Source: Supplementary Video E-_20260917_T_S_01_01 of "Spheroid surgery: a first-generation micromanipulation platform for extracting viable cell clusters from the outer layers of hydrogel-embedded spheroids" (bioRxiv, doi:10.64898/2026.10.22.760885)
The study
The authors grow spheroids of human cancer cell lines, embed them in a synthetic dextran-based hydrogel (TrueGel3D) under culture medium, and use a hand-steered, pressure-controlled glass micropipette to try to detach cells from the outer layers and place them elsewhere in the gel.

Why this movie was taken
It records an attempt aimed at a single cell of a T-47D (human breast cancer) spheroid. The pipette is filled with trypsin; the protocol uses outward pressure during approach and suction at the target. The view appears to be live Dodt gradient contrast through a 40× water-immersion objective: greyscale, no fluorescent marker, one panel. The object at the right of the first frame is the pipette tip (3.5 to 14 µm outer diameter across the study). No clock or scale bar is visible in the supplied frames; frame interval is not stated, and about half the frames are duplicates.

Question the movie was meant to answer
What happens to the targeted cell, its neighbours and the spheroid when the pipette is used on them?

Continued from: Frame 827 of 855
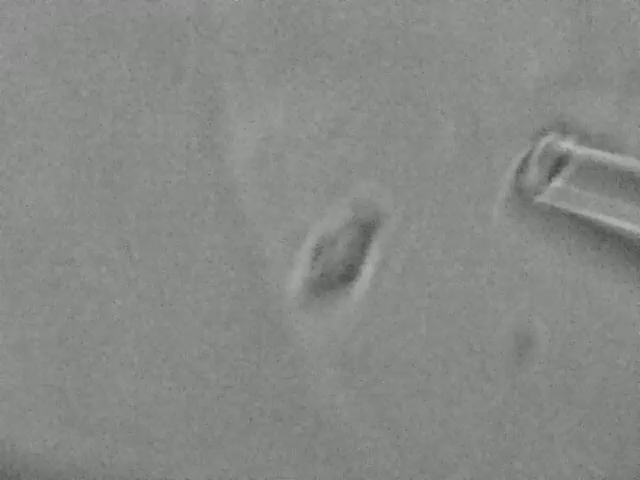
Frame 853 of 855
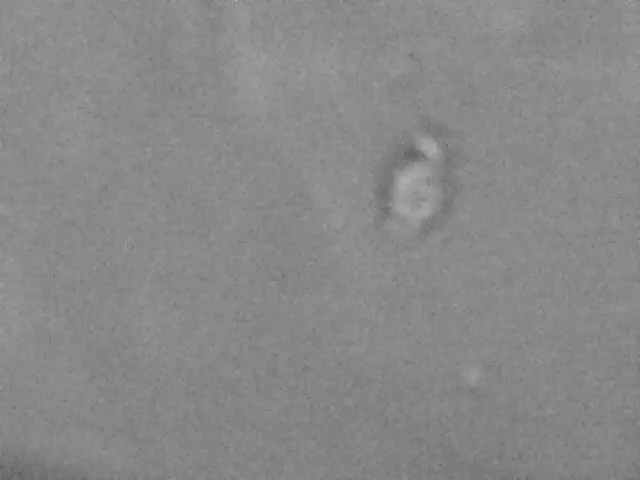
The detached T-47D body ends outside the withdrawn pipette, probably in something that can drag it. In sharp focus it is granular, with a dark rim, a small bright knob at one end and a tapered tail at the other, and is about one and a half mouth-widths long. This fits one squeezed cell with a bleb or attached fragment; the merged outline seen before was a focal effect. The intact outline argues against gross rupture, but small membrane tears and death cannot be excluded.

As the pipette leaves, the body shifts in the same direction by nearly three mouth-widths. A pale particle nearby shifts about two-thirds as far and ends up closer to the body, so view movement alone does not explain this. Gel dragged by the glass, a sticky strand or flow could pull the body. Both then move back together, which may be only a view shift; relative to the particle the body recovers about a third of its extra displacement, a weak sign of elastic recoil. No strand is visible. Meanwhile the body looks somewhat rounder, through cortical recovery, rotation or focus.

Detachment and transfer are supported; trypsin's contribution and viability remain unresolved.

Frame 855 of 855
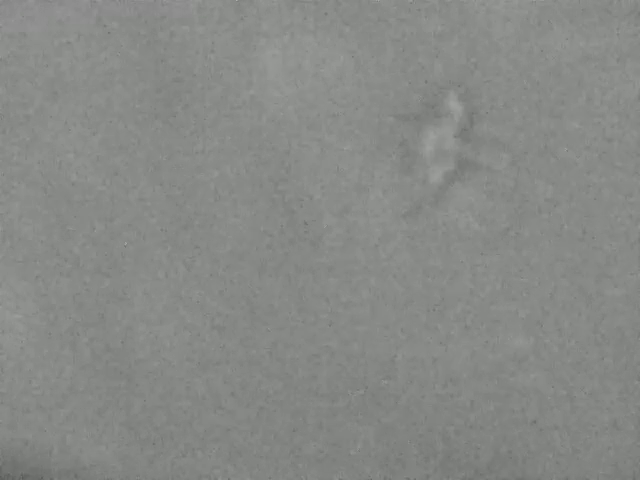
The detached T-47D body stays in one piece outside the pipette as the recording ends, but its shape is less clear. It is displaced in the same general direction as the nearby pale particle, so the view probably moved. The particle's different distance could mean local gel strain, though it is too faint to be sure.

The body looks narrower and more irregular while its granules and dark rim fade. Within two frames, a different focal slice or tilt is more likely than collapse or lysis. The end knob remains, so it still fits a squeezed cell with a bleb or attached fragment.

Faint streaks now radiate from the body. Creased gel or sticky strands would fit the elastic holding proposed earlier, but blur could also make them; they appear too fast to be new actin-driven protrusions.

The movie supports transfer of torn-off tumour material, probably including a cell, from a spheroid that stayed cohesive under loading. It does not show survival, clean single-cell release or trypsin's contribution.

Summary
T-47D spheroids probably resist cell removal because E-cadherin junctions, desmosomes and cortical actin pass a local pull to many neighbours; none of these molecules is labelled here. Times are frame numbers, because the interval is unknown. Early on (1–47), faint bands ahead of the empty tip suggested outflowing trypsin; they were not seen when the tip was sharp again near the spheroid (119–135). By 161 the spheroid was an intact mass with pale bodies bulging from its edge. The pipette indented or entered it twice (by 269 and by 439), and the surface creased around the shaft but stayed continuous. By 573 the outline was drawn to a point at the mouth with material inside the tip, and by 627 a broad cone of tissue was being pulled. The whole spheroid was towed, probably between 627 and 711 and clearly between 747 and 759. Between 759 and 761 the link failed: the spheroid snapped back out of view, leaving a ragged piece on the tip. At 807 this material, probably including a cell, was expelled, and it stayed outside the pipette to 855.

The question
The movie answers partly. The spheroid deformed, stayed cohesive and was towed (269, 439–495, 573–759), so its neighbours probably shared the load with the target. Material was torn or pulled away and placed outside the pipette (761, 807–855). It may be one squeezed cell with a bleb, a cell with a fragment, or remnants only. In the second attempt on this specimen a smooth, round body, probably a single cell, was held on the tip away from the spheroid; if magnification is the same, the body here covers only about 60% of that area, which argues against a multicellular clump. The original target cannot be traced: the dome-shaped body facing the tip was lost by 269. Lasting damage to neighbours, a wound in the spheroid, survival of the released body and any effect of trypsin are not shown, and this movie has no trypsin-free control.

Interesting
1. The spheroid was towed four to five mouth-widths while a second mass stayed nearly still (747–759), then returned at least about four within two frames (759–761). Its surroundings seem compliant but elastic, and the piece left on the tip suggests that tissue tore rather than slipping off the glass. I am confident of the tow and the fast return, less so that gel supplied the pull. Beads in the gel and a force-calibrated pipette, with E-cadherin blocked or the gel stiffened, would compare cohesion with anchorage.

2. Pale, rounded bodies bulged from the spheroid before any visible contact (from 81), and another appeared beside the crease during loading (351–367). They could be loosely attached cells, blebs or dying cells being shed, and so easier but poorer targets. Their presence is clear; their identity is uncertain. Membrane, nuclear, annexin V and viability dyes before manipulation would distinguish them.

3. After expulsion the body drifted back about two-fifths of its path while the pipette was still (811–821), and later it shifted with the leaving pipette more than a nearby particle did (839–849). Gel strain, backflow or sticky DNA strands could couple them. Confidence is high for the first return, moderate for the second movement and low for the streaks at 855, which may be blur. Gel beads, an extracellular DNA dye and DNase would test this.

